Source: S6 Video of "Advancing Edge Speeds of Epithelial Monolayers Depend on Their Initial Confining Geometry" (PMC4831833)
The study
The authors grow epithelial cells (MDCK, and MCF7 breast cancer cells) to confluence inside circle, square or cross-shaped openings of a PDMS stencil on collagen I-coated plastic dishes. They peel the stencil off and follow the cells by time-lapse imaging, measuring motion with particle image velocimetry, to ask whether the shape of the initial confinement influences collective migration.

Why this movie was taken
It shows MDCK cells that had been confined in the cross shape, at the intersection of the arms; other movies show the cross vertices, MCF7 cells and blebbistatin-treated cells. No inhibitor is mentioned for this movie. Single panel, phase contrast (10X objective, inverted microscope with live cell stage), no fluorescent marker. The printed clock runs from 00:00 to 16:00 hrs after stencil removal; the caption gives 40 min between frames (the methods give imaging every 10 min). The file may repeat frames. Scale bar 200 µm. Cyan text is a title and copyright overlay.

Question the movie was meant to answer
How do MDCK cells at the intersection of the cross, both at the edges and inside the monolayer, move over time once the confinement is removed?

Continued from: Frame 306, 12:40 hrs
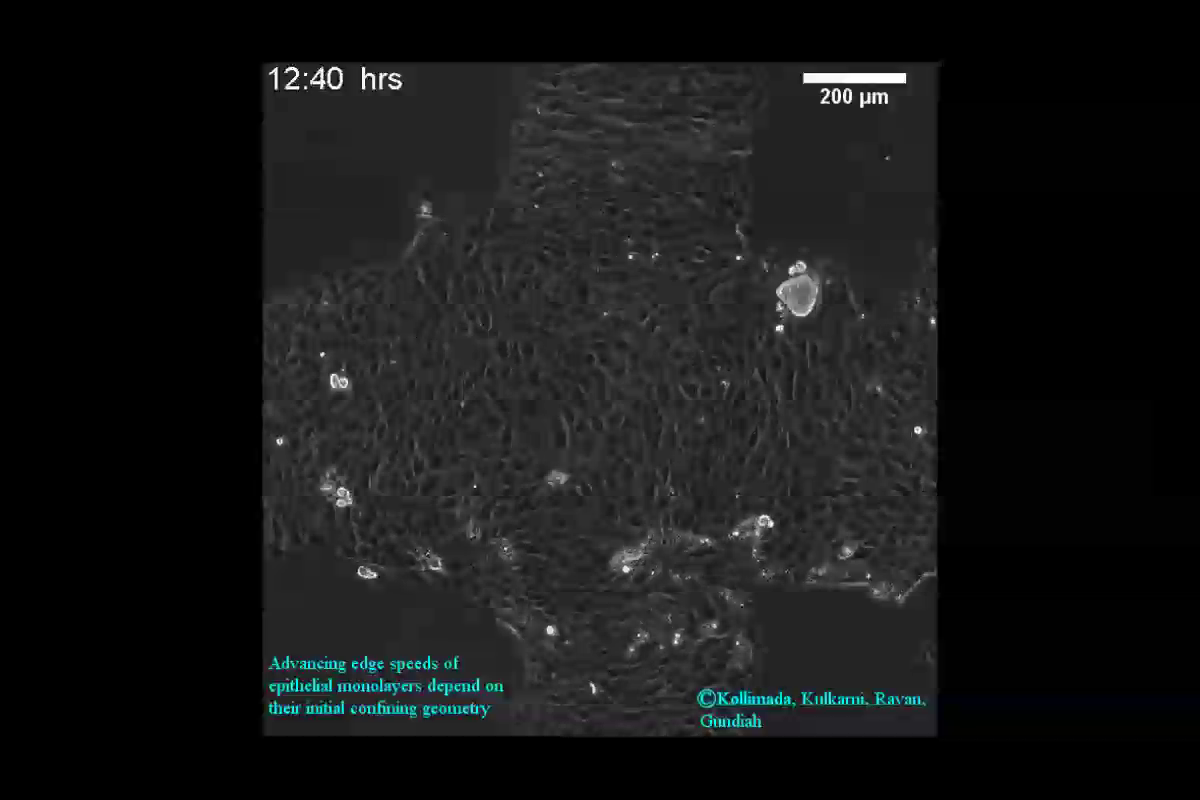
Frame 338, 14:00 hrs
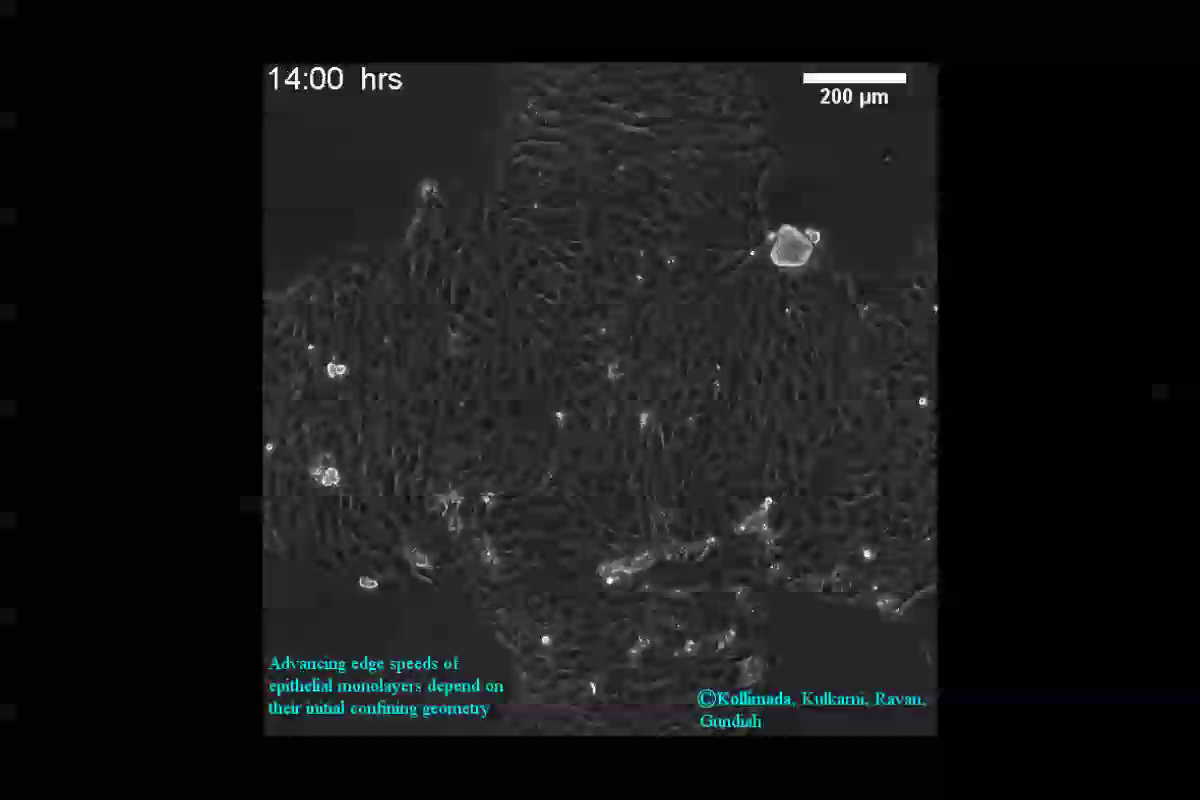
The epithelium is now widening its arms mainly toward their nearest free margins, with the upper arm's right edge out by roughly 35 µm. In the left and right parts of the wide arm, most bodies riding on the upper and middle sheet shift up by about 20–55 µm, while one near the lower left margin moves down. Their paths now follow the crosswise cell elongation better than the earlier drift away from the centre. At the base of the upper arm, small bodies instead move about 30–45 µm back toward the centre, most also drifting to that arm's right margin, so this tissue is probably being drawn sideways and inward as the arm widens. The large aggregate climbs about 90 µm, mostly after 13:20, again outpacing the sheet.

Where the lower arm joins, the two clumps separate by another 50 µm or so, and material between them is drawn into a streak, so stretching there continues.

The central granular cluster has largely gone. Nearby, one cell that looked rounded at 13:20 is a small bright body by 14:00, with another bright body and a granular patch close by. These are probably dying or extruding cells, though division is not excluded. Such losses seem scattered, and the sheet shows no gap, so neighbours probably close over each site.

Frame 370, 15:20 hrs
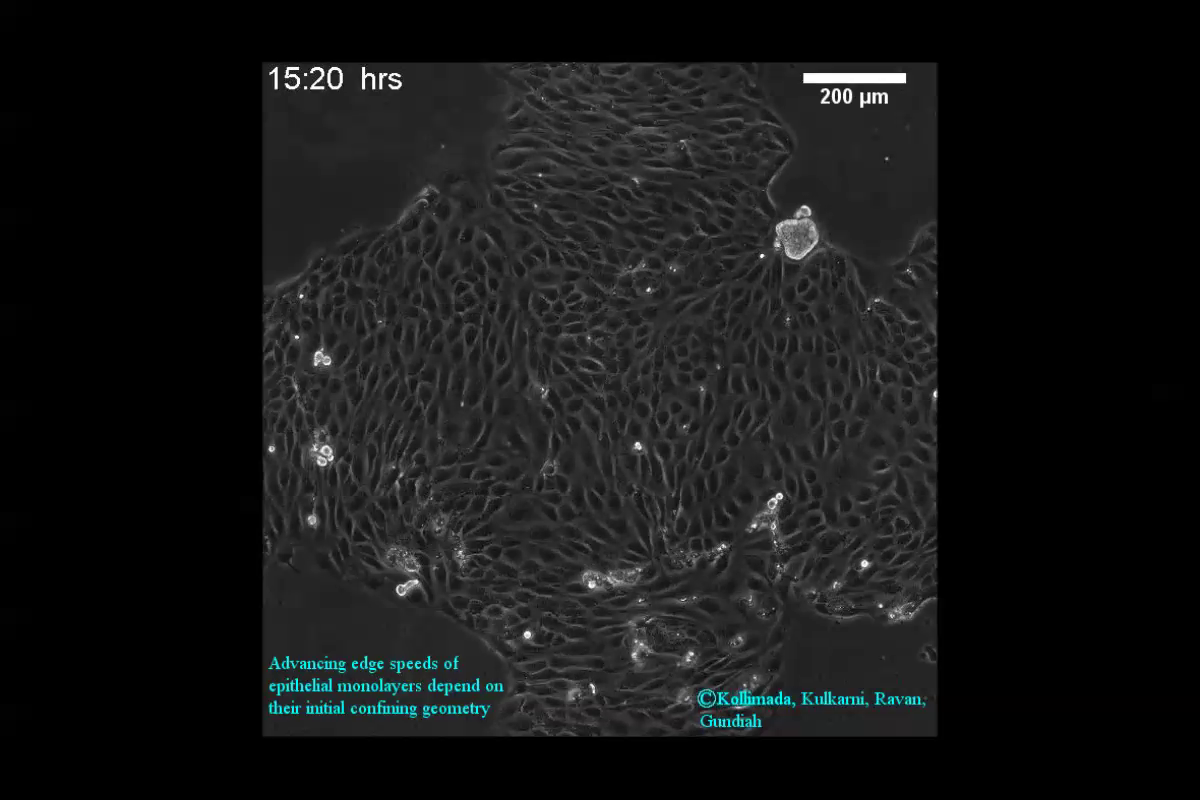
The epithelium is still spreading from its junctions outward, and its cells remain stretched toward their nearest free margins. Cells lie crosswise in the upper and lower arms and across much of the wide arm, but many in the centre are rounder, as expected if pulls from several directions balance there. The sharper outlines come from video compression, not flattening.

At the upper right, a group advanced about 40 µm by 14:40, then slowed, leaving a concave bay beside the large aggregate; the straightening I described there did not last. Cells now fan toward the aggregate, which has hardly moved since 14:40, so it may be attached to the sheet and focusing tension.

Near the lower left corner, clumps shifted 35–60 µm toward the margin, while the two across the lower arm separated by about another 50 µm, so stretching continues. Followers have further levelled the lower right finger. One hazy central body vanished after 14:40 without leaving a gap, consistent with extrusion.

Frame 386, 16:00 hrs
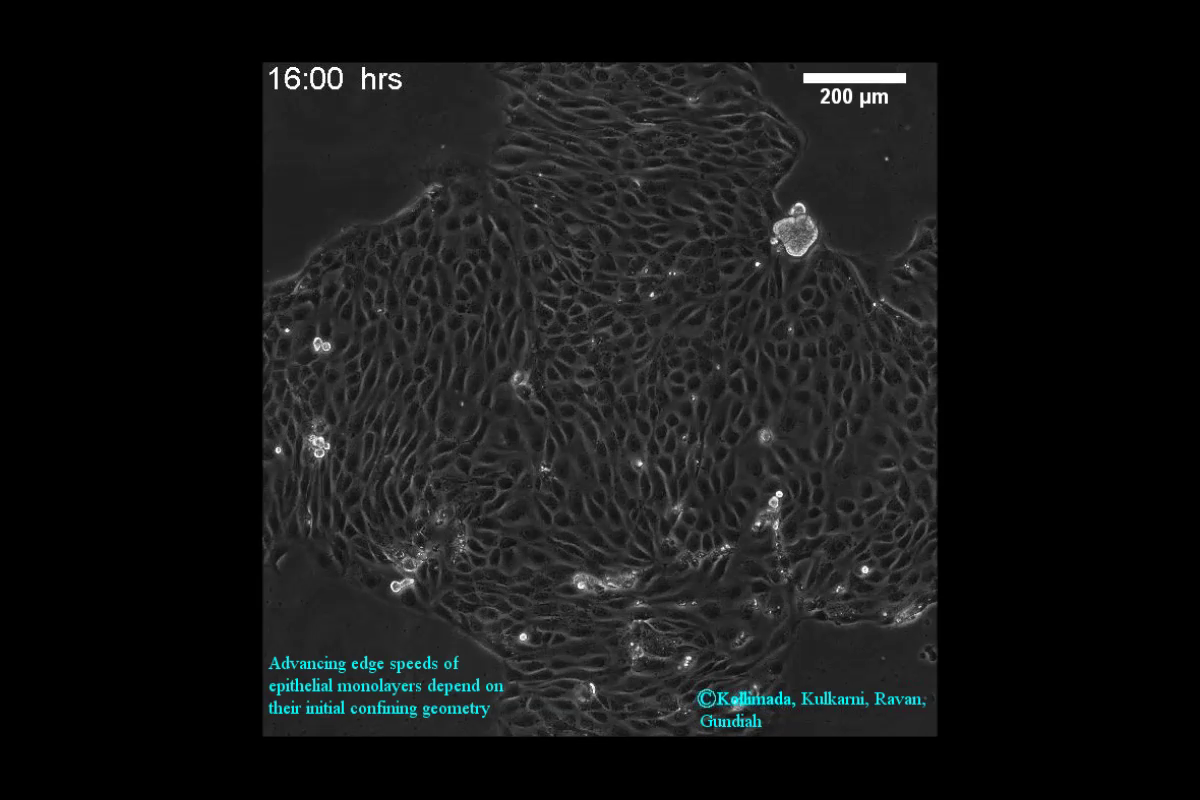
The epithelium is still spreading at the end of the movie, and local attachments continue to shape its edge. At the upper right, the leading group and the concave bay behind it moved out together by roughly 15–20 µm, while the large aggregate barely moved. Cells still fan toward it, which fits the idea that it is attached to the sheet and focuses tension, although that tension is not measured.

In the left arm, two clumps riding on the sheet rose about 15–30 µm toward the upper margin. Across the neck of the lower arm, the left clump moved about 20 µm farther from its nearly stationary partner, so stretching there continues.

Rounded, bright cells have appeared in the centre and in the right part of the intersection, and could be dividing or extruding. A hazy ring-shaped body has shrunk to small granules, more like death or extrusion. The sheet remains continuous around them, so cell loss is not breaking its mechanical connection to the margins.

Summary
MDCK cells hold together through junctions, grip collagen and pull on one another, so freed edge cells can draw a whole sheet outward while followers also crawl. At 00:00 the epithelium kept its moulded cross shape with cobblestone packing. By 02:00–05:20 edge groups had advanced unevenly as lobes, notches and finger-like tips, while the smooth right margin of the upper arm held back. Interior cells became clearly aligned toward their nearest free margins from about 04:00. From 06:40 lagging cells caught up: the lower right notch let go between 07:20 and 08:40, and the upper right arc opened mainly from about 08:40 to 12:40. Bodies riding on the sheet then moved apart, notably across the lower arm's neck, where two clumps separated by a little over 200 µm between 09:20 and 16:00. The upper arm widened from roughly 110 to 550 µm over 16 h, and the sheet stayed continuous despite scattered cells that probably died or were extruded. Lamellipodia, actin cables and forces were inferred, not seen.

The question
The movie answers this partly. Edge cells advance outward as connected groups, unevenly at first (02:00–05:20). Upper-arm margins average roughly 12–16 µm/h, with local pauses and catch-up. Re-entrant corners all move out, on different schedules: the upper left fills obliquely by 04:00, the lower left by 05:20, the lower right advances early but keeps a notch until after 07:20, and the upper right arc stays within about 10 µm until 05:20 before opening slowly. Interior cells stretch crosswise within each arm and stay rounder in many central places (09:20, 15:20, 16:00). Riding bodies suggest outward interior movement in the wide arm, but at the upper arm's base they turn back toward the centre and, in most cases, that arm's right margin (12:40–14:00). Individual interior velocities are not resolved. One cross, without another shape, cannot show that geometry controls speed.

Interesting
1. The upper right concave margin held for hours, then opened from its far end, although other concave corners advanced early. In MDCK sheets concave edges favour actin bundles and convex ones lamellipodia [PMC12527913], so contractile tension may have resisted spreading; damaged collagen or debris could also explain it. The delay is clear, the cause uncertain. Image actin and phosphomyosin live, cut the margin with a laser, and map collagen.

2. Cells fanned toward the large aggregate late in the movie (15:20–16:00), beside a concave bay. It slid out and back earlier (06:00–07:20), so it was then loose; it may later have attached and focused tension, or be sitting where alignment already converges. I am moderately sure of the fanning, and unsure of the cause. Remove or add aggregates and measure traction forces.

3. The upper arm widened about fivefold without gaps, whereas a blebbistatin-treated MDCK arm in the same study widened only about 1.3-fold in 16 h. Myosin activity therefore probably supports spreading overall, though that is a different, narrower arm. Elongation clearly contributed; flattening, division and cells arriving from elsewhere may too. Bright rounded cells could be dividing or leaving. Track labelled nuclei with a caspase reporter, repeat with division blocked, and measure cell area and height.

